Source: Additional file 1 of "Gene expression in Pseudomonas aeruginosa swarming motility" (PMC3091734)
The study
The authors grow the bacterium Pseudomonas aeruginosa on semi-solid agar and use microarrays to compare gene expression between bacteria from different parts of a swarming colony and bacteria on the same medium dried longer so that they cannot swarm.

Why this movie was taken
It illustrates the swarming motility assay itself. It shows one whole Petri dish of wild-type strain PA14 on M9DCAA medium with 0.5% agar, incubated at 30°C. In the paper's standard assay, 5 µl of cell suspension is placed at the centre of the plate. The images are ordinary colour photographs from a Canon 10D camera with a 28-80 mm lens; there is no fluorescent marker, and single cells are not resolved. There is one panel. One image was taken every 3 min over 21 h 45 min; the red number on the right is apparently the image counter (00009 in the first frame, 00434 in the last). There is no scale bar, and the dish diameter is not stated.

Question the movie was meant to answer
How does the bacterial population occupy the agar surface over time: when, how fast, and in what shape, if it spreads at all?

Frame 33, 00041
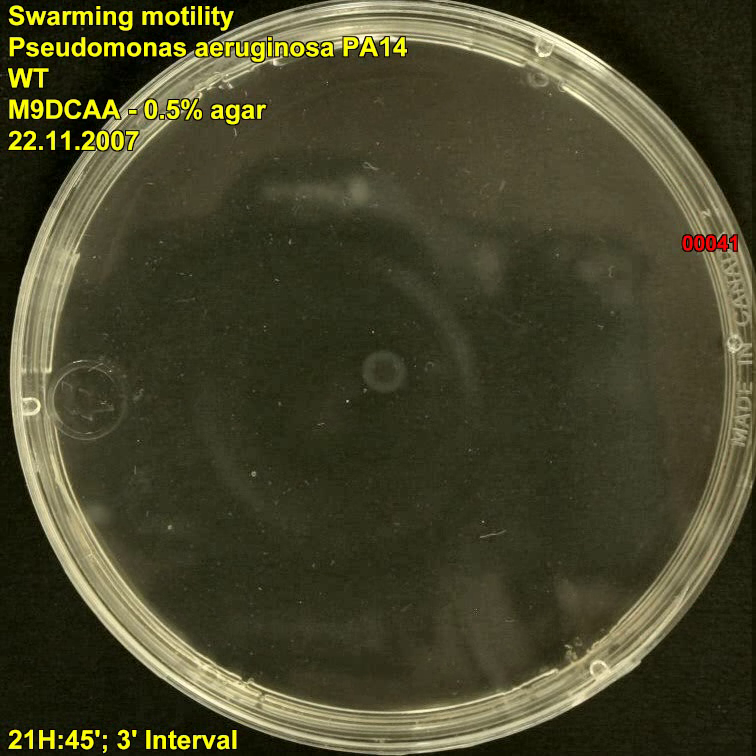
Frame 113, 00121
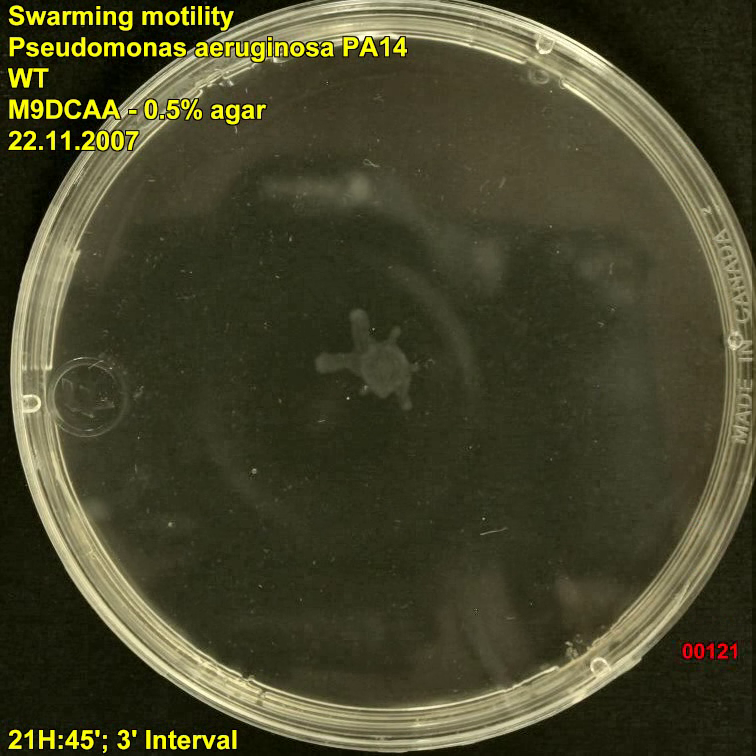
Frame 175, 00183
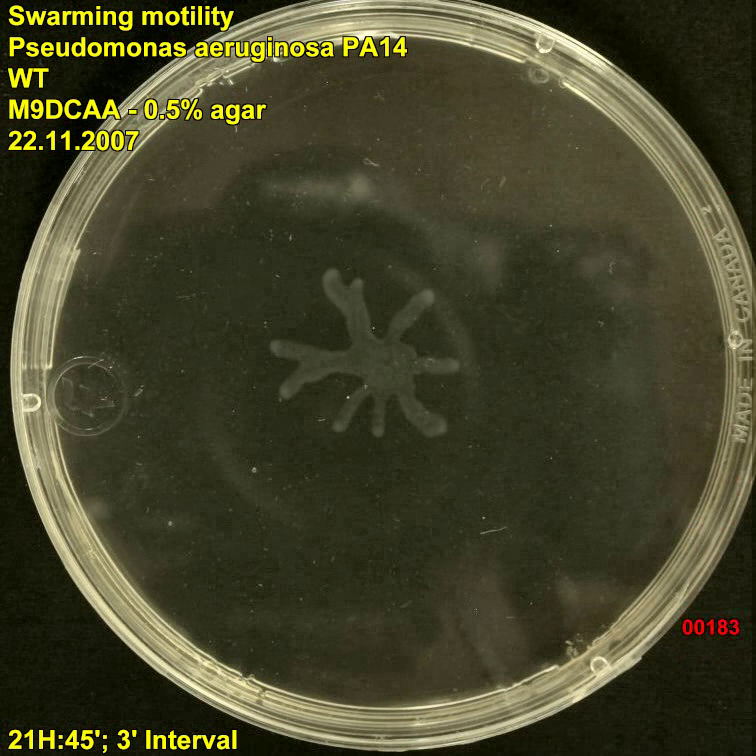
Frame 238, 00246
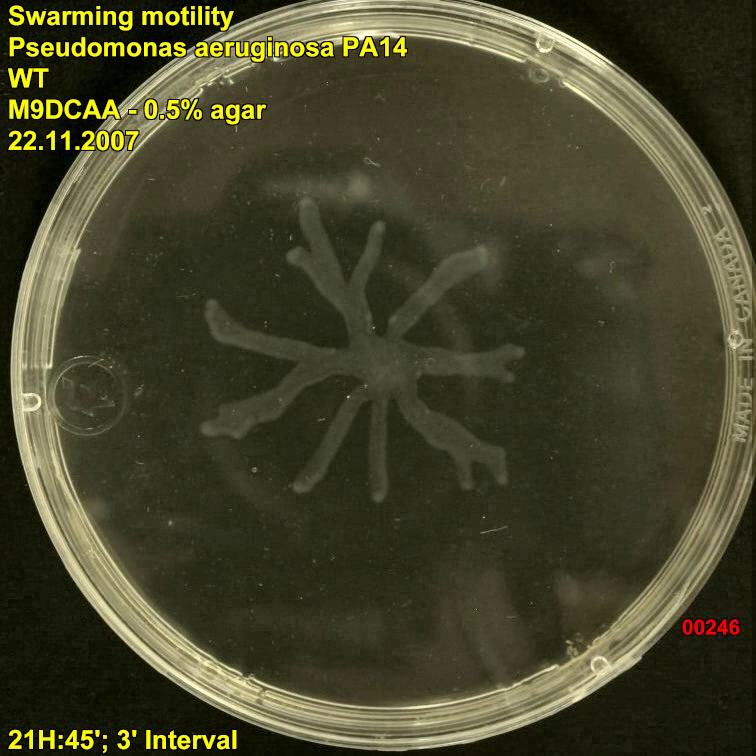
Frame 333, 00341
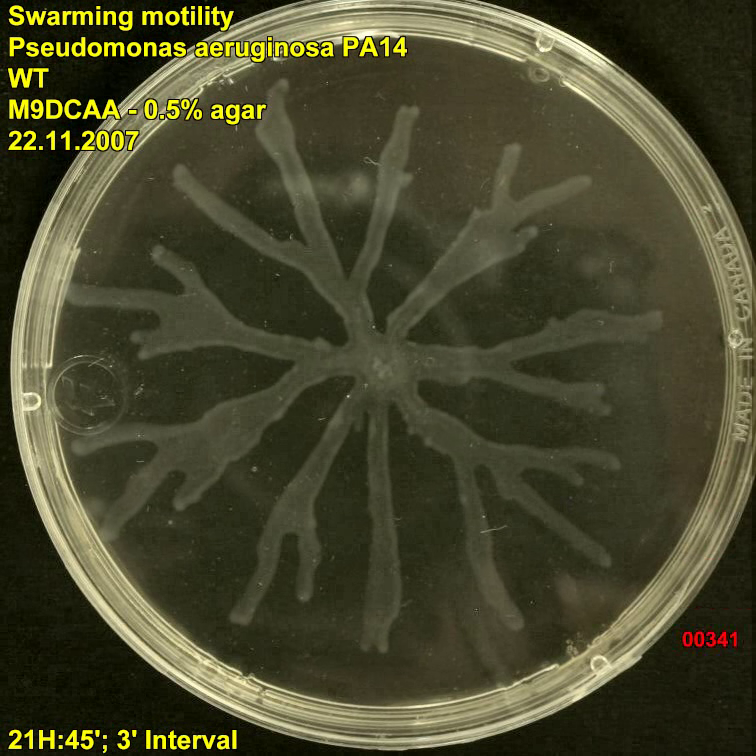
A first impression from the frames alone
Possible thin front of fluid or surfactant running ahead of the visible swarm. Seen: the kymograph shows a very faint diagonal streak in still-bare agar ahead of the arm front. It runs roughly parallel to that front and reaches a given position very roughly 50 frames (about 2.5 h) earlier. Similar faint streaks seem to lie behind the front. Established: P. aeruginosa rhamnolipids and their precursors can spread beyond the visible cells on soft agar. Inference: an almost cell-free film edge could bend or dull reflected light as it travels outward, which would directly explain how arms sense neighbours without touching. The signal is close to the noise, and a ghost reflection of the swarm in the lid, or compression, could produce it. None of the notes mention it.

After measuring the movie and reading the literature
Clear fluid edge runs ahead of bacterial swarm
Where the camera's own reflection falls on the agar, a nearly invisible curved edge, most likely the rim of the bacteria's known surfactant layer, can be seen moving outward ahead of the upper arms of the swarm on this one plate.

Limits first: this is one plate, the paper has no other movie, and there is no surfactant-free mutant or dye, so the chemical nature of the edge and any role in how arms avoid each other are untested.

A swarming Pseudomonas aeruginosa colony secretes surfactants that wet the agar. The question was whether a faint diagonal line in the kymograph could be the edge of that wetted zone.

The line is real. In the raw frames it is about five times the noise, and mirrored inward lines show nothing comparable. It is a smooth arc bridging the gaps between arms, accepted in 13 of 36 sectors: eleven across the top and upper right, two at lower left. In six fitted upper sectors it moves at 1.05-1.29 px per frame, close to the arms (mean 1.09, longest 1.19). It leads two upper arms by 20-28 px, roughly an hour, and a shorter one by 45-52 px, which accounts for the first reader's 2.5 hours.

Its visibility is informative. On the edge, patches where the static camera reflection is steep give a signal of 9.3; less steep patches give 2.9, near the inward control of 2.3. Equally steep patches 30-60 px off the edge give 0.9-2.6. A transparent slope bending a reflection would do this; a lid ghost should look like fingers, and a layer of cells should brighten unpatterned regions too.

Several measurements go the other way. The sign of the contrast does not follow the radial gradient, so the edge profile is unresolved. Only 89 of 161 steep patches show a strong signal (inward control 6 of 161). Some steep regions on the right gave few detections. A circle fitted to the upper pieces misses the lower-left piece by 14 px, so a complete ring is not shown. Swollen agar or a very thin layer of cells cannot be excluded by pixels alone.

The source paper says these surfactants diffuse rapidly on a surface and imagines a surfactant-rich area protecting the tips, but reports no edge in the movie. Its only swarm figure marks none; the other two are gene-expression charts.

The phenomenon is already published. Kasallis and colleagues (2023) reflected a chequerboard off PA14-derived swarms and saw a larger boundary around all tendrils, invisible in ordinary light and keeping pace with the tips. A companion study found it missing without rhamnolipids and their precursors, and a review says it precedes the tendrils. Here the camera's reflection served by accident as the pattern. The finding is sound but known.

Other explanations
Compression or noise: about 1%. Against it: inward and off-edge controls, raw frames. 
Drift or a moving reflection: about 1%. Drift between frames 185 and 235 is under 1 px, and steep places are quiet off the edge.
Lid ghost of arm tips: about 3%. The edge is a smooth arc bridging gaps, not finger-shaped; no direct optical test is possible.
Sparse cells ahead of the arms: about 4%. Signal in less steep places is only slightly above control (2.93 v 2.32), so little scatter is added, but single cells are not resolved and a very thin layer cannot be excluded.
Swollen agar or osmotic fluid without surfactant: about 8%. The images cannot separate this from a surfactant film; the literature also leaves open what the zone consists of.
Drying or condensation front: about 1%. It would have no reason to keep pace with the arms.

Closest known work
Nearest: PMC10327653 (Kasallis 2023, opened). Patterned-reflection imaging (IRIS) of a PA14-derived strain shows a larger circular boundary around all tendrils, invisible in ambient or uniform light, expanding with the tips (r = 0.99). Same: curved edge ahead of the arms, matching pace, need for a patterned reflection. Differs: deliberate LCD pattern, 37 C, lid removed, whole boundary seen.
PMC10540625 (2023, opened): same zone, absent in delta-rhlAB; tendrils stay within it.
PMC10540860 (review, opened): states that the liquid-like zone precedes tendril growth, citing its refs 38-43.
PMC3233055: could not be opened. PMC4613199 (B. subtilis film flow): search listing only.
Left as new: nothing in kind; only position and lead numbers for this plate.

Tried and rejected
Against the reading: contrast sign does not follow the radial gradient (rho 0.01); 23 of 36 sectors show no accepted edge, and steep reflection at 0-25 and 352 degrees gave at most 7 detections per sector; 275 degrees gave 8 inward v 0 outward and 295 degrees 10 v 5; lower-left detections miss the upper circle by 14 px and give an outlying speed of 1.67.
Faulty attempts: the first detector let arm tips leak into bare agar, replaced; a check gave no output; arm-tip tracking failed in a check and for early frames in a check, so tip radii come only from a check. Pooled speeds 1.27 and 1.33 mix sectors and are not used. The a check circle (sd 7 px) included noisy sectors and is replaced by a check.

